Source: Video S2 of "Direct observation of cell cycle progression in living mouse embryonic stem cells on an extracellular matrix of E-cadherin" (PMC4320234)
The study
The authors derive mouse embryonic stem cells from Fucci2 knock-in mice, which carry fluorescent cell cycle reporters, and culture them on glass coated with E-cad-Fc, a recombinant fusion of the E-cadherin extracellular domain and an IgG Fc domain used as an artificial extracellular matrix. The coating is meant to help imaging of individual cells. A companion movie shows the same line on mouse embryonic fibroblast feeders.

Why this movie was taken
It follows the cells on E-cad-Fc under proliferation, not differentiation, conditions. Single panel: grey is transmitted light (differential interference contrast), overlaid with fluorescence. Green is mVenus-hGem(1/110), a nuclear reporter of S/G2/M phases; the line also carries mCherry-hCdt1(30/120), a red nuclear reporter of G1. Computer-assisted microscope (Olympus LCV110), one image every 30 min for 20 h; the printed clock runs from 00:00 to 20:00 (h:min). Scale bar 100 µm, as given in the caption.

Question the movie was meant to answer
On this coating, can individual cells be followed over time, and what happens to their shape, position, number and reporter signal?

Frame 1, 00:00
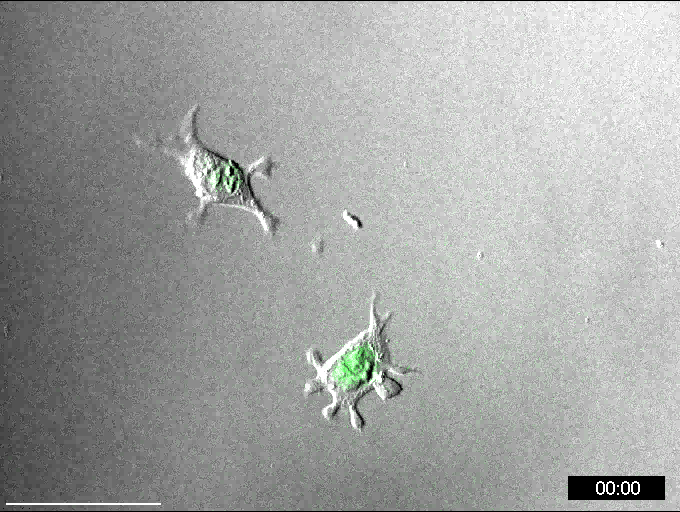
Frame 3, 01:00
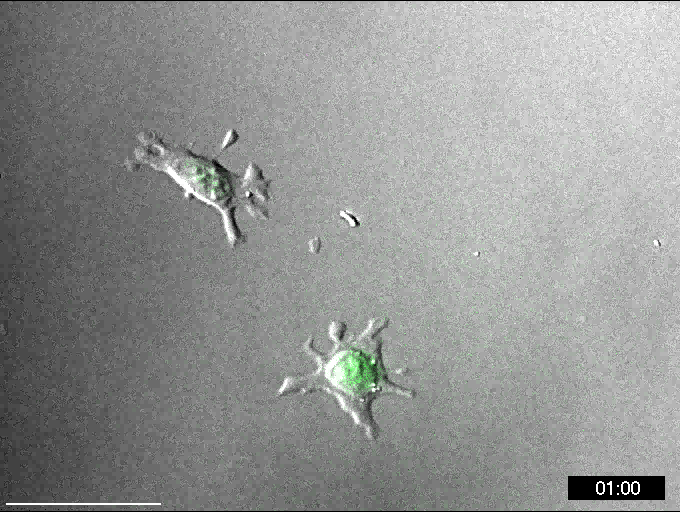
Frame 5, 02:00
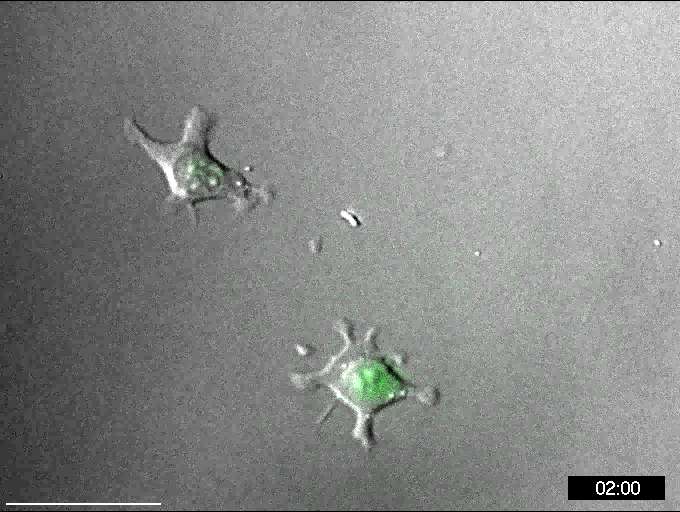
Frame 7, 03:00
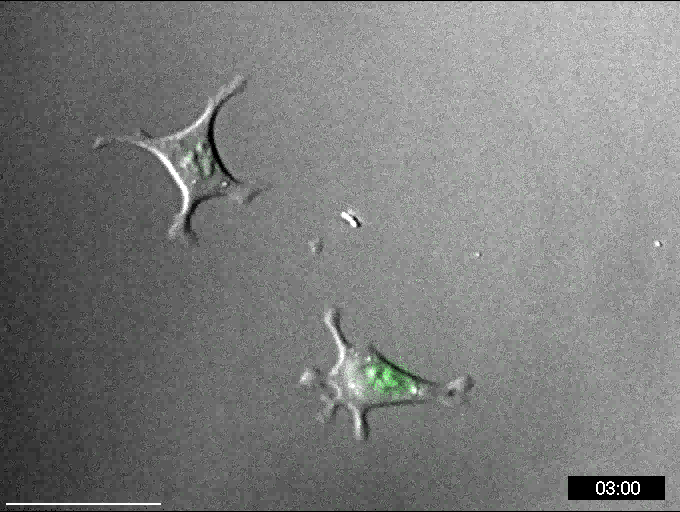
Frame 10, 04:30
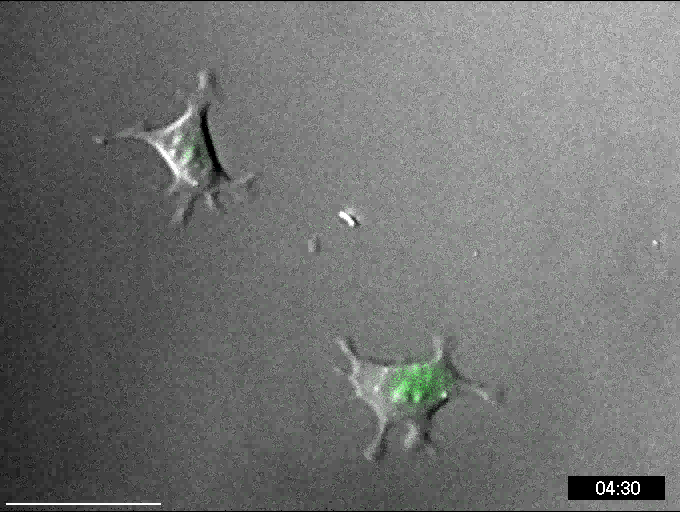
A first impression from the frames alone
Daughters stay far dimmer than their mother at an age when they should be as bright, so the two generations' reporter timelines do not match. Seen: the lower mother is already bright in mVenus-hGem at 00:00, about 9.5 h before its daughters appear. Its daughters look negative for about 3.5 h and are still clearly fainter than that starting level at 20:00, about 10.5 h after birth. Arithmetic: at least 9 h positive plus 3.5 h negative gives a cycle of at least about 12.5 h if the generations are alike, near the upper part of the 11-14 h cited in the notes. On that schedule the mother would have been only about 3.5-4.5 h old at 00:00, an age at which its daughters show almost nothing. Inference: the daughters' S phase may be slowed (imaging stress, isolation, the coating), reporter output may fall with time (bleaching, silencing), or the mother's cycle was much longer than 14 h. The notes treat each rise separately and miss this mismatch.

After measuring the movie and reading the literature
Dim daughter cells partly explained by longer cycle
Newborn mouse stem cells in one family look much dimmer in a cell-cycle reporter than their mother did; wavering image brightness and a cell cycle longer than the viewer assumed explain much of this, but these daughters also brighten two to three times more slowly than their mother, and the movie cannot say why.

What cannot be tested comes first: no daughter is filmed to its next division, no red or replication marker is shown, and raw channels are absent. Any statement about a slowed cycle is therefore inference.

What is seen: the lower mother is green until she divides; both daughters lose the signal at birth and regain it slowly, from about 13:00. At 20:00 they hold about half her 00:00 integrated green, though only a quarter of her peak, because the late image is blurrier. Brightness of all cells and of empty glass wavers together (rank correlations 0.8-0.9), so single frames mislead. With one shared exposure correction the lower daughters end at 0.75-0.78 of their mother's start, and the single upper daughter in view at 0.84-1.06; averaged frames give lower values, 0.49-0.64 and 0.63-0.83. The two mothers differ six-fold although they divide within the same half hour, so absolute brightness is a poor clock between cells.

The finder assumed an 11-14 h cycle. The paper measured a median of 16 h on this coating, with bars from 14 to 18 h. Giving the mother her daughters' lag of about 3 h, straight-line fits place her cycle near 16 h, and her age at the start at about 7 h rather than 3.5-4.5 h. In Video S3, on the same coating but in differentiation medium, 3 of 3 dividing cells were at 2-5% of their maximum 17-22 h before division. A long, slow green ramp is therefore ordinary here.

What goes against this: in the lower family the daughters' signal climbs at only 0.36-0.38 of the mother's rate, with an interval that excludes equality. At the mother's inferred age they are still two- to three-fold dimmer. Forcing both generations onto one curve needs about 22 h (18-26 h), more than the paper's bars. The two ways of dating the mother thus disagree. The upper family, with one daughter, shows no clear slope difference, but its estimates are unstable. Video S3 cells also reach a larger share of their maximum by 9.5 h before division than the lower mother does.

A longer cycle with display artefacts is the best main cause (about 60%). The leftover slope difference could be slower S phase, slower reporter production, focus, or imperfect correction. Strong bleaching is unlikely, as the mother brightens under the same light. Sisters resembling each other, and unrelated cells differing, is known for ES cells on this substrate with another reporter (PMC5833898).

Conclusion: observation real but inflated; interpretation partly supported, through its third option. Low interest: one family, two daughters.

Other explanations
1. Display, exposure and focus alone: about 10% as sole cause. For: shared flicker, blur, clipped floor, saturation; the ratio moves from 0.49 to 0.78 with the correction chosen. Against: the lower slope ratio stays below 0.5 in every joint fit.
2. Daughters' S phase or cycle truly slowed (light, isolation, time in culture): about 15%. For: lower slope 0.36-0.38, 2 of 2 daughters. Against: upper daughter 0.74-1.11 (1 of 1), CI includes 1; no second division and no S-phase marker. E-cad-Fc is reported to raise proliferation over gelatin, though not in this line.
3. Bleaching or silencing: about 5-10%. Mother brightens under the same light, against strong bleaching; silencing untestable.
4. Newborn cells make reporter more slowly and speed up as they grow (convex ramp): about 10% as the main cause, likelier as a contributor. Late daughter slope ranges 1.1-10.6k/h with exponent, so untested. S3 mothers look concave rather than convex, which goes against it.

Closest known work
Nearest: PMC4320234 (source, opened): same cells and coating, 14-18 h cycles; no intensity timeline.
PMC5833898 (opened by passages): mouse ES cells tracked singly on E-cadherin-Fc; sisters more alike than non-sisters in interdivision time and, in maintenance medium, Nanog-GFP. Same: alike sisters, variable strangers. Differs: no Fucci, no mother-daughter reporter curve in the passages read.
PMC1762325 (opened by passages): more proliferation on E-cad-Fc than gelatin; no Fucci.
PMC8915856 (opened by passages): feeding-dependent green changes in Fucci ES populations; a possible time-in-culture cause; no lineages.
PMC12738901 (abstract only): light-dose effects on mitotic timing.
Left as new: only a 2-daughter, 1-family slope difference of unknown cause.

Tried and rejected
Threshold-area photometry gave daughters 80k and 56k because it counted halo; replaced by apertures. First aperture script failed. Separate fits let the exposure exponent vary from 0.42 to 0.88 between cells, which biases comparisons; the shared-exponent fit was added and shrank the level gap but not the slope gap. The upper mother's zero-crossing is unstable (-5.4 or -10.2 h), so her implied cycle (17.7 or 22.5 h) is weak. Late-slope test dropped. MEF movie unusable.

